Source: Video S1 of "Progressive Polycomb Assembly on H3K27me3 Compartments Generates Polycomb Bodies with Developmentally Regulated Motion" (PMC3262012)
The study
The authors image fluorescent Polycomb group proteins and histones in living fly embryos, and track nuclear spots over time at several developmental stages. Polycomb (PC) is a gene-silencing protein that accumulates in nuclear spots called PC bodies.

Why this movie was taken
It is the short, fast time-lapse of PC. Embryos carry a PC-GFP fusion transgene, shown in grey (brighter means more PC-GFP). The paper says epidermal cells in the anterior part of the embryo were filmed. Each clip is a single 2D confocal plane; short time-lapses were taken every 250 ms for 15 s, with a 70 nm pixel in the original images. A title card opens the file, and yellow text labels the stage. The caption lists stages 5, 11 and 15; they appear to be separate clips shown in turn, but this and any repeats are not confirmed. No clock or scale bar is visible in the two frames checked.

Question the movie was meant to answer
Do PC-GFP spots change position within the nucleus over seconds, how, and how do the three stages compare?

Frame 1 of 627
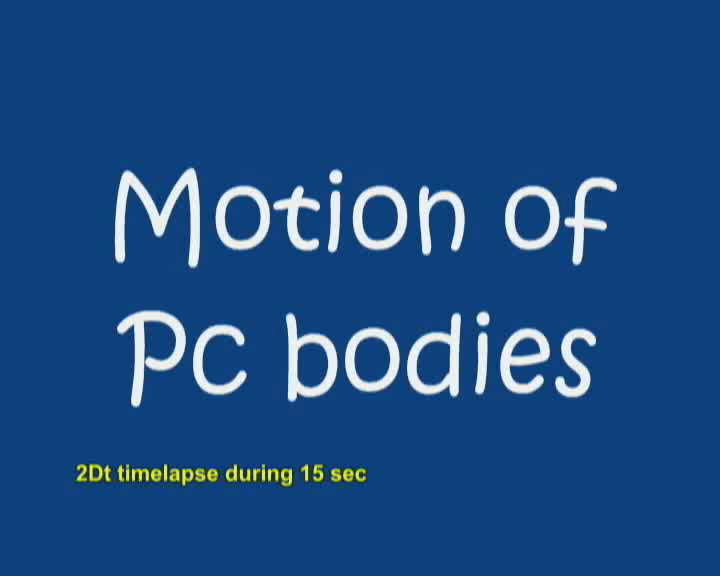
Polycomb silences developmental genes, notably the Hox clusters, in fly nuclei. From other work, PC belongs to the PRC1 complex, and its chromodomain binds histone H3 trimethylated on lysine 27, the mark laid down by PRC2. PRC1 gathers at Polycomb response elements and compacts the surrounding chromatin. Where target loci concentrate enough PC, singly or by contacting one another, the nucleus shows a PC body, above a diffuse pool of PC. Single PC molecules exchange within seconds to minutes, so a body can persist while its molecules turn over.

A PC body should therefore move largely as its chromatin does: thermally driven jiggling, restrained by the chromosome fibre, its attachments and its crowded surroundings. PC-GFP lets the authors follow this in anterior epidermal cells over 15 s, and ask whether the freedom to move changes from stage 5, when the blastoderm has just cellularized or is still doing so, to stages 11 and 15, as cells become committed and differentiate. In a single plane, a body that fades may simply have moved out of focus, and whole-nucleus drift must be separated from motion inside it.

No nucleus is visible yet: this frame is a title card announcing a 15 s two-dimensional time-lapse, so it says nothing about PC's state.

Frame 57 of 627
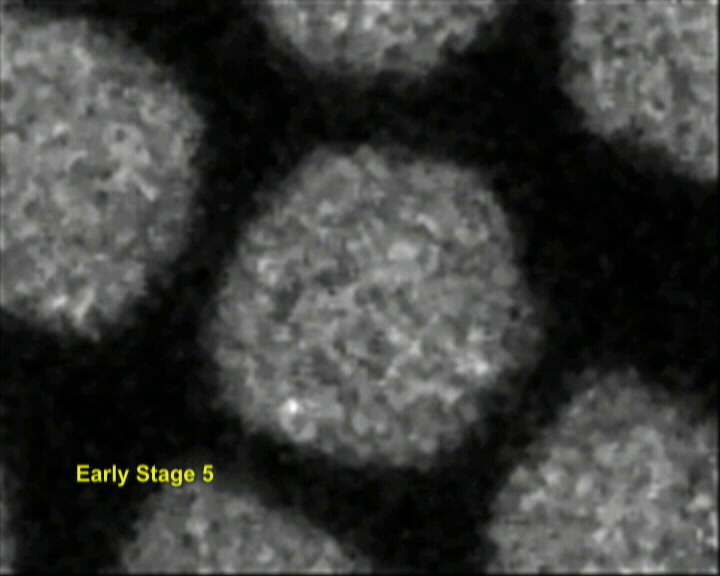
In these nuclei, labelled early stage 5, PC is already inside but mostly not gathered into bodies. PC-GFP fills each rounded interphase nucleus and leaves the surrounding cytoplasm almost dark, so nuclear import is strong. Within the nuclei the signal is finely mottled, and only a few patches stand out, the clearest near the edge of the central nucleus. Those may be early PC bodies, but some of the grain is probably detector noise, so one frame cannot settle it.

The label narrows my earlier timing: cellularization should only be starting. From other work, this is the beginning of the long cycle 14 interphase, after rapid divisions that left little time to build chromatin states, and H3K27me3 is still accumulating. With few well-marked sites, much PC probably diffuses or binds only briefly. Real bodies should persist and move coherently over successive frames, while noise will not. No motion can be judged yet.

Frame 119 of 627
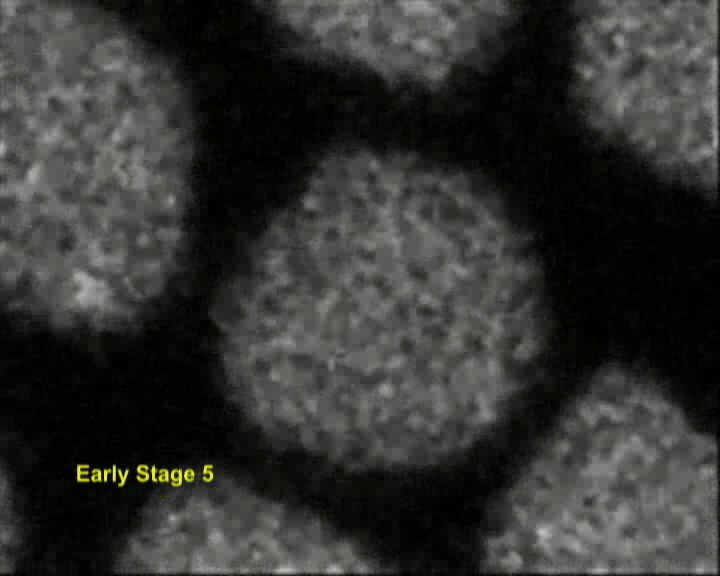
At least two of the patches I doubted are real PC bodies. In the central nucleus, the one at the edge recurs frame after frame through the first half of this interval, reaching nearly twice the diffuse level, and a weaker second across the nucleus recurs through much of it; the surrounding mottle rearranges between frames, as noise and freely moving PC would. Measured against its nucleus, the edge body creeps outward by about 6% of the nuclear width while it is clear. This fits PC held on chromatin that wanders within a small territory; one short outward creep is too little to call directed.

The edge body then falls to barely above the diffuse level, and a patch appears slightly farther inside, possibly the same body; neither patch is distinct now. Slipping out of the focal plane is likelier than disassembly, though low contrast against the abundant diffuse PC could also hide them. A neighbouring nucleus still has a clear patch near its edge. The nuclei drift slightly and dim overall, probably through bleaching, so PC loss cannot be inferred.

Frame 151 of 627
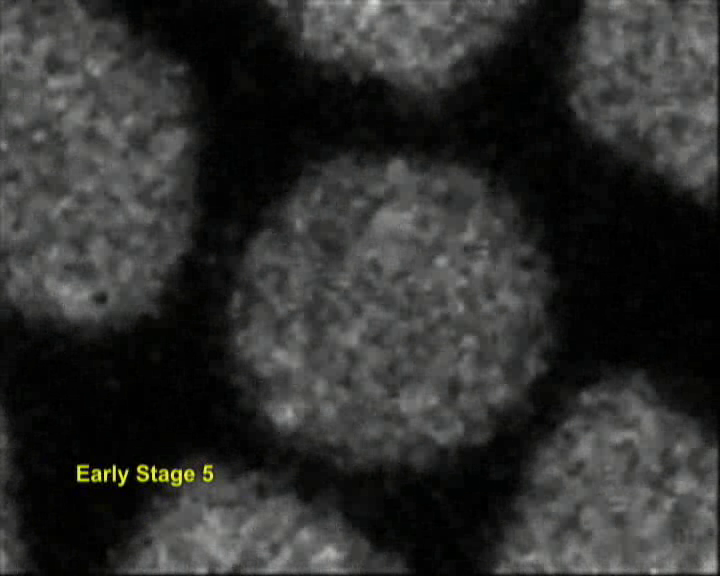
PC remains gathered at a few chromatin sites in the central nucleus, and these sites wander only locally. The patches lost at the previous note were probably hidden, not dismantled: PC-GFP patches reappear near two separate parts of the nuclear margin. One fades in and out. The other is clear midway through the interval, then weak, then distinct again at nearly the same place. If an earlier, more interior patch is the same body, it moved slightly toward the edge and then stayed, covering less than about a tenth of the nuclear width. That fits a tethered chromatin segment jiggling in a small territory better than free diffusion or directed transport.

The body's changing brightness probably reflects small movements through the focal plane plus noise; PC exchange cannot be read from it. In the neighbouring nucleus, the patch near the edge becomes less distinct. Everywhere else the mottle keeps rearranging, so most PC still appears to be in the diffuse or briefly bound pool.

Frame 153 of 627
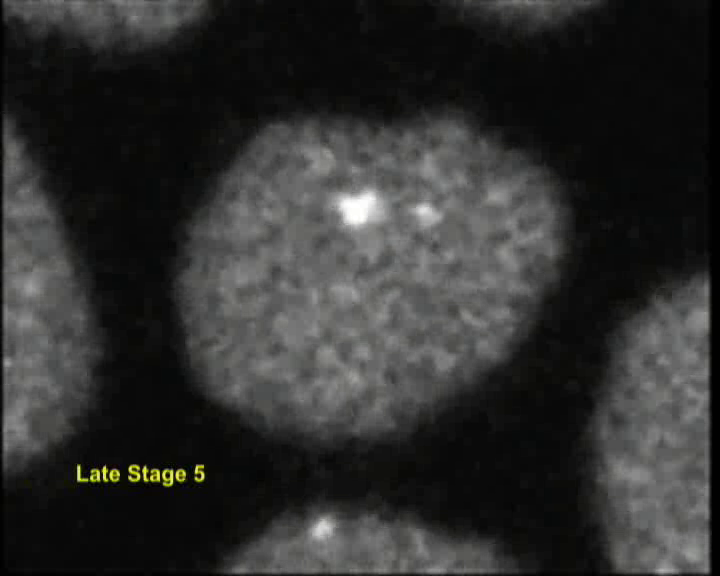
By late stage 5, PC has concentrated at a few chromatin sites strongly enough to form unmistakable bodies. This is a new clip of different nuclei, so the change is a comparison between stages and their assembly was not filmed. The central nucleus holds one bright, slightly lobed body about 2.5 times the diffuse level, with a smaller, dimmer one close by, and a neighbour has one near its edge. The small body is only as strong as the early stage 5 edge body was at its clearest; what is new is the large one, which carries roughly three times as much PC-GFP above background, relative to the diffuse pool.

Most of each nucleus still carries finely mottled PC-GFP, so a large diffuse or briefly bound pool persists. From other work, H3K27me3 is nearly absent before cycle 14 and rises sharply during it [PMC4358338], giving PRC1 more stable docking sites. The largest body may be a silenced Hox cluster, perhaps with paired homologues or several loci in contact, but PC-GFP cannot identify the DNA. Nuclei without a body may simply hold theirs outside this plane. With such contrast, motion should now be easier to follow, though none can be judged yet.

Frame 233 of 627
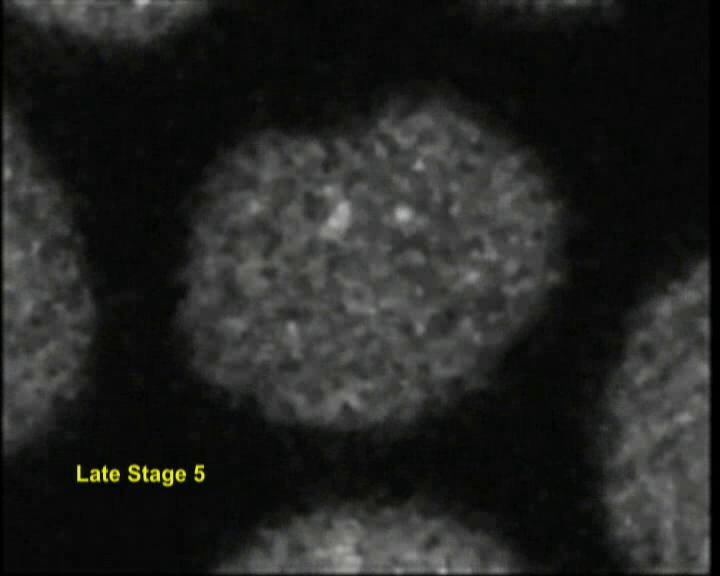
Both PC bodies in the central nucleus persist and move only within small territories, as expected for PC riding on tethered chromatin. The larger one jitters back and forth while shifting by about a twentieth of the nuclear width. The smaller one fades midway, then returns with a similar net shift, leaving their separation close to where it began. They could share a chromatin domain, but slight rotation or deformation of the nucleus may carry both: the envelope beside them flexes, its indentation deepening midway and then shallowing and broadening, while the nucleus as a whole hardly translates. No contact or fusion is clear.

From frame to frame the larger body's outline looks lobed, elongated, compact or crescent-like, but over a second or so it stays one compact, slightly oval body of constant size. Most of the shape change is therefore noise rather than rearranging segments. Its height above the diffuse pool also holds steady through nearly all of the interval, so the general dimming is mainly bleaching, and the weak body at the end is at most a brief dip, perhaps through slight defocus. PC release is not indicated. The neighbour's edge body also disappears and recurs weakly.

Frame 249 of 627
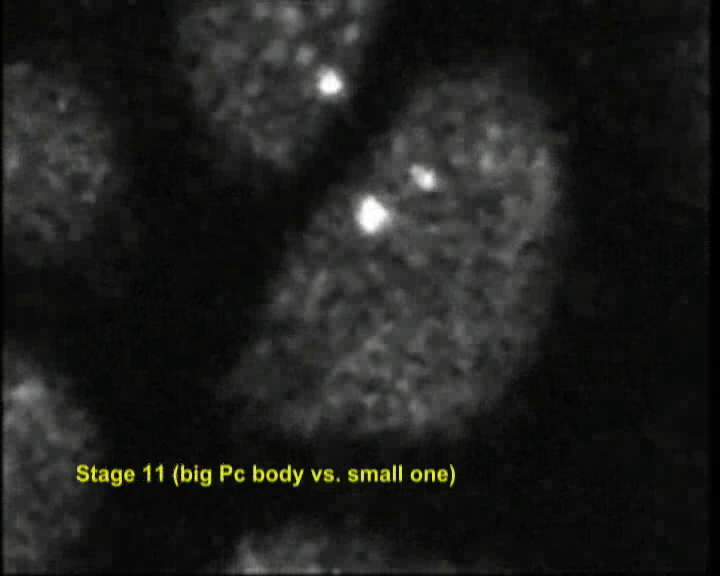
By stage 11, PC stands out far more strongly against the diffuse nuclear pool. This is a new clip of different cells, so again the build-up was not filmed. The central nucleus holds a large, compact PC body near its margin, about four times the diffuse level, and a smaller one close by; a neighbour has one intense body and several fainter ones. Sharper contrast suggests that more PC is held at target chromatin, although display scaling could contribute. From other work, co-repressed Hox clusters can meet within one PC body [PMC5051650], so the large body may contain several loci, although the same study found such contacts rare in wing discs. The label invites comparing big and small bodies: a larger assembly could move less through greater drag or more tethers, but motion cannot be judged yet.

At the end of late stage 5, the larger body partly recovered in nearly the same place, supporting a brief dip over PC loss. The envelope there kept flexing, its indentation flattening and re-forming, with little displacement of that body, which weakens my deformation explanation.

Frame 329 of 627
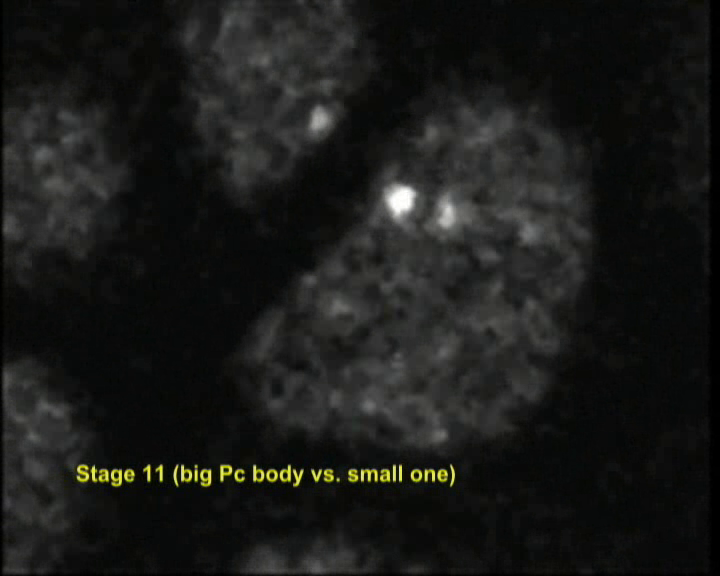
In this stage 11 nucleus, the small PC body ranges farther within its surroundings than the big one, which suggests looser tethering, although one pair of bodies cannot establish a size rule. Some of the displacement is the nucleus itself drifting and changing shape, and the neighbour's bright body also shifts largely with its own nucleus, so tissue movement probably contributes.

Beyond that drift, the big body stays compact and keeps almost the same depth below the nuclear margin, sliding slightly along it. The small one first edges away along the margin, then in the later part of the interval sinks deeper into the nucleus by about a tenth of its width and draws closer to the big body. The line joining them turns gradually by about 45 degrees while the nucleus turns only a few degrees, so in-plane rotation cannot explain it. Tethered chromatin swinging or tilting could. The small body briefly looks elongated, with a faint smear beside it, so a second site may have contributed, but its path is continuous from frame to frame, which makes mistaken identity less likely. The bodies remain separate, with no fusion.

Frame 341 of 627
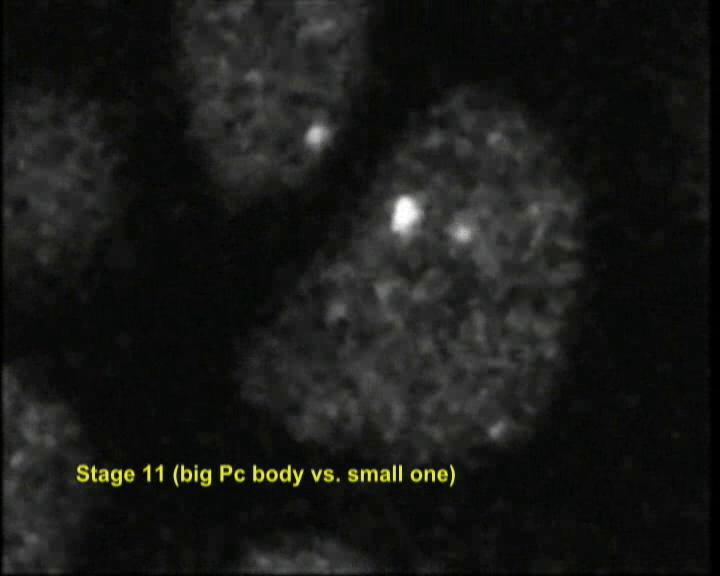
The two PC bodies keep moving partly independently, and the small one still ranges more. Its distance from the big body widens gradually by about a quarter, with small fluctuations, reversing the earlier approach; this fits separate chromatin segments wandering on their own tethers better than two loci being drawn together to fuse. The line joining them also goes on turning, and the small body sinks a little deeper into the nucleus, continuing the course it had already begun.

Much of the big body's displacement is probably not its own, because the neighbour's bright body shifts similarly in its own nucleus, as expected if the tissue drifts. Its depth below the nuclear margin hardly changes, as through the rest of the clip, so it may be held near the envelope, although a tether to nearby chromatin would do the same.

The small body stays traceable along a continuous path, which supports its being the body seen earlier. It alternates between elongated and compact while losing contrast more than the big body does, probably as its chromatin tilts or leaves the focal plane, with noise contributing; PC exchange cannot be read from this.

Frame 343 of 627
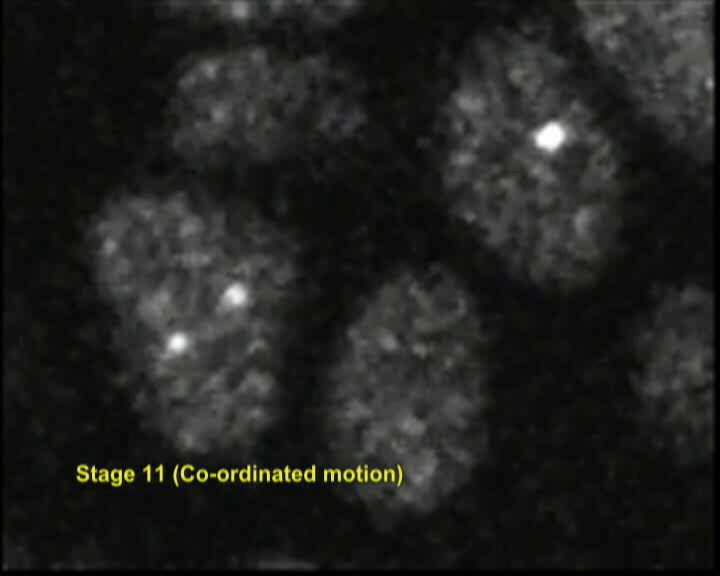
In these stage 11 cells, PC is again concentrated at a few chromatin sites, but this is a new clip of different nuclei, so nothing has changed within one cell. One nucleus holds two compact, similarly bright PC bodies well inside its margin, separated by roughly two-fifths of its width. A neighbour has a single, more intense body. Others show only mottled PC-GFP, perhaps because their bodies lie outside this plane.

The label says motion is coordinated, presumably between the paired bodies, in contrast with the partly independent pair before. They are clearly separate here, so coordination would need a mechanical link: the whole nucleus drifting or rotating, a shared chromosome segment, or a larger chromatin region moving as a unit. From other work, chromatin in cultured cells can move coherently over micrometres for seconds. If the bodies shift together relative to their own nuclear outline, simple drift becomes less likely. No motion can be judged yet.

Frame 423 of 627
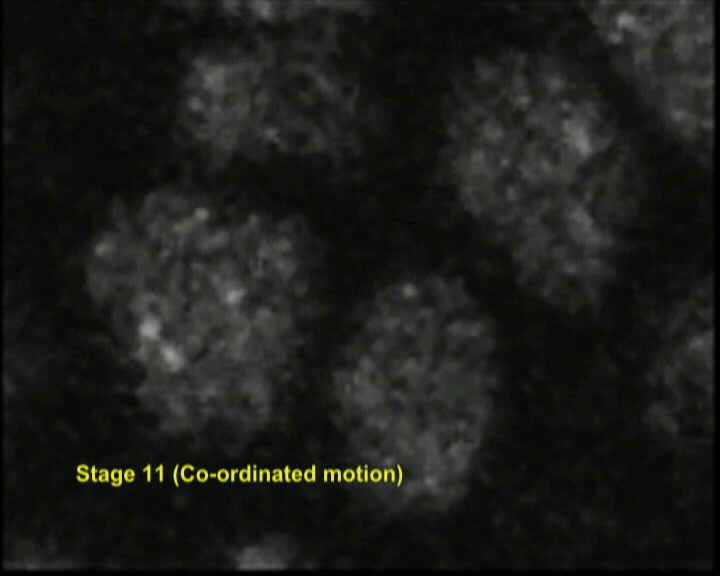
PC stays concentrated at the same chromatin sites, which wander locally while holding a loosely shared arrangement. In the nucleus with the paired bodies, the inner body strays by no more than about a tenth of the nuclear width and ends near where it began. A third PC site becomes clear beside the outer body, closer to the margin, where a faint patch already lay. It probably came into focus rather than formed, so I may have assumed the wrong coordinated pair. When distinct, these two neighbours keep similar spacing and orientation, even as the nucleus rounds, and late in the interval they repeatedly run together into a short streak and separate again, consistent with a shared chromatin domain. The original pair's spacing stays similar at first, then widens by roughly a fifth, so it is not rigidly coupled. None clearly fuse.

The neighbouring nucleus's intense body moves toward its margin early, farther than its nucleus drifts, then stays close by. It loses contrast gradually and is nearly indistinct in the last frame, although it remained recognisable just before. Gradual defocus with bleaching probably explains this, so PC release cannot be inferred.

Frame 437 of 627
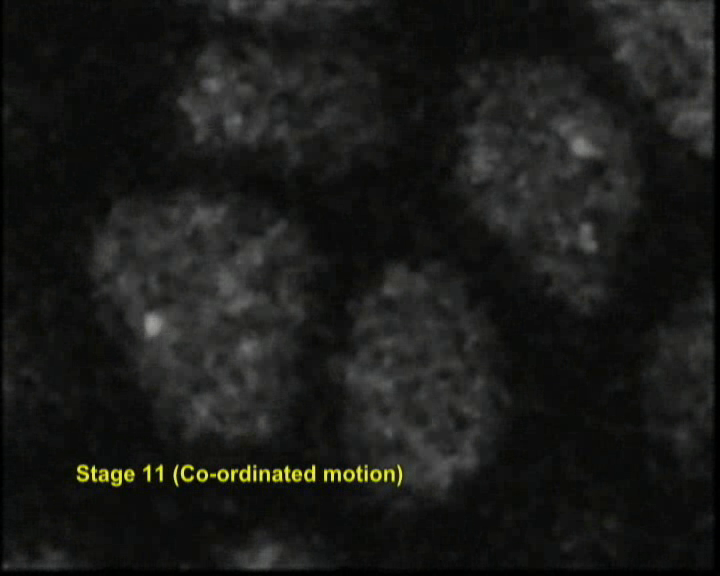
The two neighbouring PC bodies near the nuclear margin look physically linked. Twice more they appear as one continuous PC-GFP streak along the same axis, and between those moments they resolve into two spots again. This strengthens the idea of a shared chromatin domain, probably a PC-coated segment that tilts or flexes through the focal plane, although blur could bridge two close bodies. By the end only the one nearer the margin, the site that had become clear later, is distinct, compact and almost where it started. If the two had fused, the body would probably be larger or lie between the old positions, so its partner has more likely left the plane.

The inner body fades in and out while a separate site deeper in the nucleus, faintly visible alongside it earlier, brightens briefly. This looks like another locus crossing the plane rather than a long jump.

The neighbouring nucleus's intense body returns near its previous position, dims and returns again, so it never left its site; noise and slight defocus explain this better than PC release. A second site in that nucleus also becomes distinct.

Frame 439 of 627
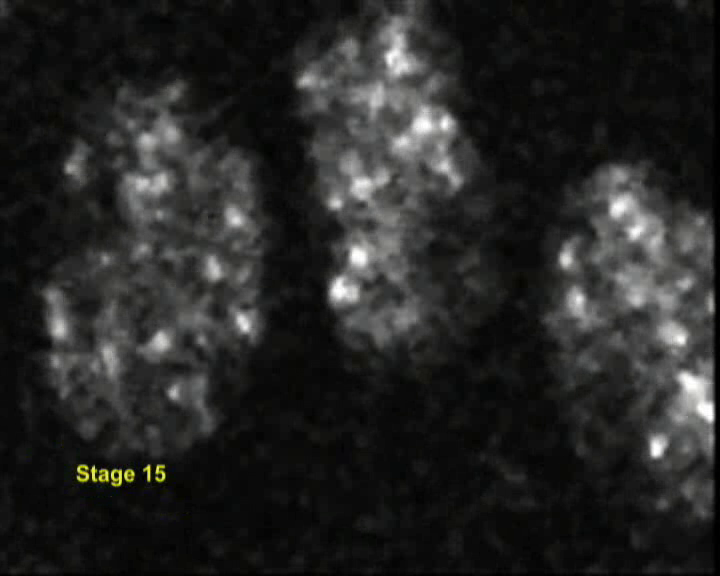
By stage 15, PC occupies many chromatin sites per nucleus instead of the one to three bodies that stood out at stage 11. This is a new clip of different cells, so the increase was not filmed. Each of the three nuclei holds several compact PC bodies of varied size and intensity, some at the margin and others inside, and the middle nucleus has an almost continuous cluster along one side. Mottled PC-GFP persists between them. Overall brightness is a poor guide, since the previous clip had bleached and display scaling may differ, but the number of distinct bodies is harder to explain that way.

Differentiating epidermal cells probably keep more genes under stable Polycomb repression, with PC bound longer. The dim region inside the middle nucleus could be a nucleolus or a part curving out of focus. If chromatin is now more constrained, these bodies should jiggle over shorter distances than at stages 5 and 11; no motion can be judged yet.

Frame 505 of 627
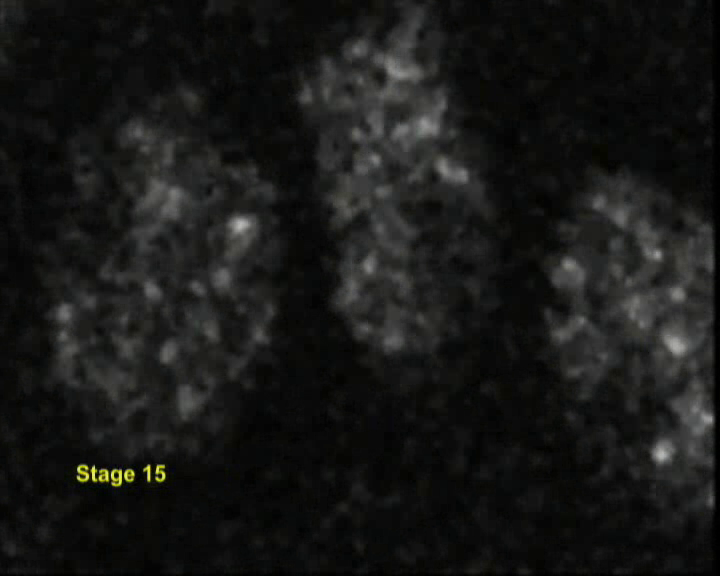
At stage 15, the PC bodies stay close to home within their nuclei, which supports the prediction that PC-bearing chromatin is tightly constrained. In the left nucleus, the recognisable bodies end displaced together by about 3% of the nuclear width. The bodies in the middle nucleus shift together in a different direction and those in the right nucleus hardly at all, so this is mostly each nucleus drifting on its own. With that drift removed, bodies in the left and right nuclei lie within about 1 to 2% of the nuclear width of where they began, with nothing like the wide swing of the small stage 11 body. More PRC1-bound contacts, compaction or a more crowded nucleus could each restrain them.

In the middle nucleus, the marginal bodies look by turns like a pair, a streak and an arc. Over a second or so they form a fairly steady curved cluster, so neighbouring PC-coated segments blurred by noise and slight tilting explain this without fusion, and the faint appearance in the last frame is sudden rather than a gradual loss. All three nuclei dim, probably by bleaching, but the same pattern of bodies remains recognisable when noise is averaged out, so fewer distinct bodies need not mean PC release.

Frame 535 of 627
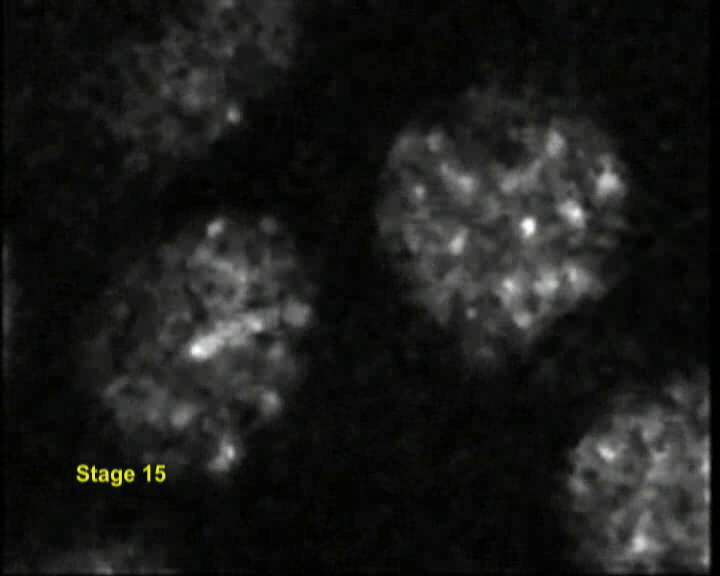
Many dispersed PC sites look like a recurring feature of stage 15 nuclei, because a second clip of different cells shows them too. One rounded nucleus carries about ten compact PC bodies, both inside it and near its margin, above mottled PC-GFP. In a neighbour, PC forms a beaded bar across nearly half the nuclear width, brightest at its inner end. This is probably several PC-bound loci lined up along a chromosome segment or in adjoining domains, although blur could bridge separate bodies. Another nucleus shows only one clear body, perhaps because the plane grazes it.

Before the switch, the earlier nuclei kept dimming with little displacement. A marginal site in the middle nucleus came and went near one place, as tethered chromatin crossing the focal plane would. The bar now offers a test: coherent bending or rotation would support a physical link, whereas independently wandering beads would argue against one.

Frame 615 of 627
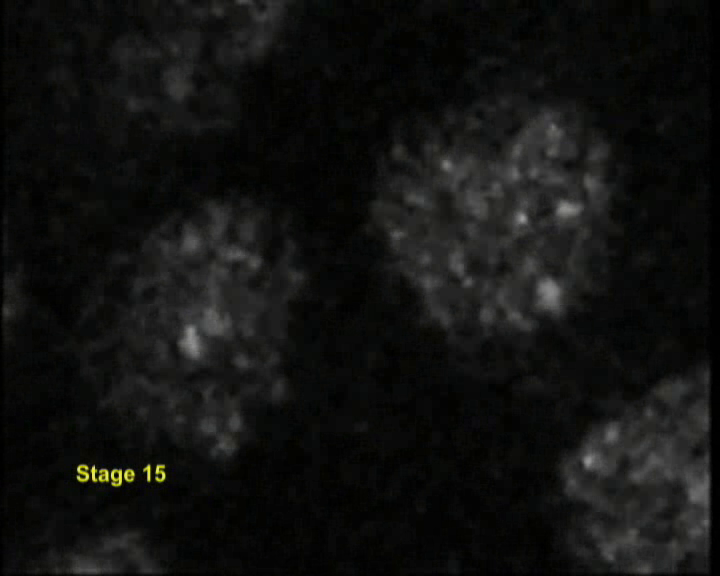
PC-bearing chromatin in these stage 15 nuclei again holds its place, supporting the idea of tight local confinement. In the rounded nucleus, a central body repeatedly recurs within a few percent of the nuclear width, despite fading once. A neighbour toward the margin drops out and returns at nearly the same separation, while the angle between them wavers slightly. Each locus therefore probably jiggles on short tethers in a fairly stable chromatin framework. Part of the small shared shift at the end is nuclear drift.

The bar fails my test as a single rigid unit. Its middle soon fades while the inner and marginal ends remain distinct; later the inner end stays almost fixed and only short streaks or neighbouring patches appear beside it. Several loci at slightly different depths, or a flexible segment, would explain this, so a physical link remains unproven.

In the rounded nucleus, a cluster of bodies thins to one clear, broader patch, but focal shifts and progressive bleaching prevent reading this as fusion or PC release.

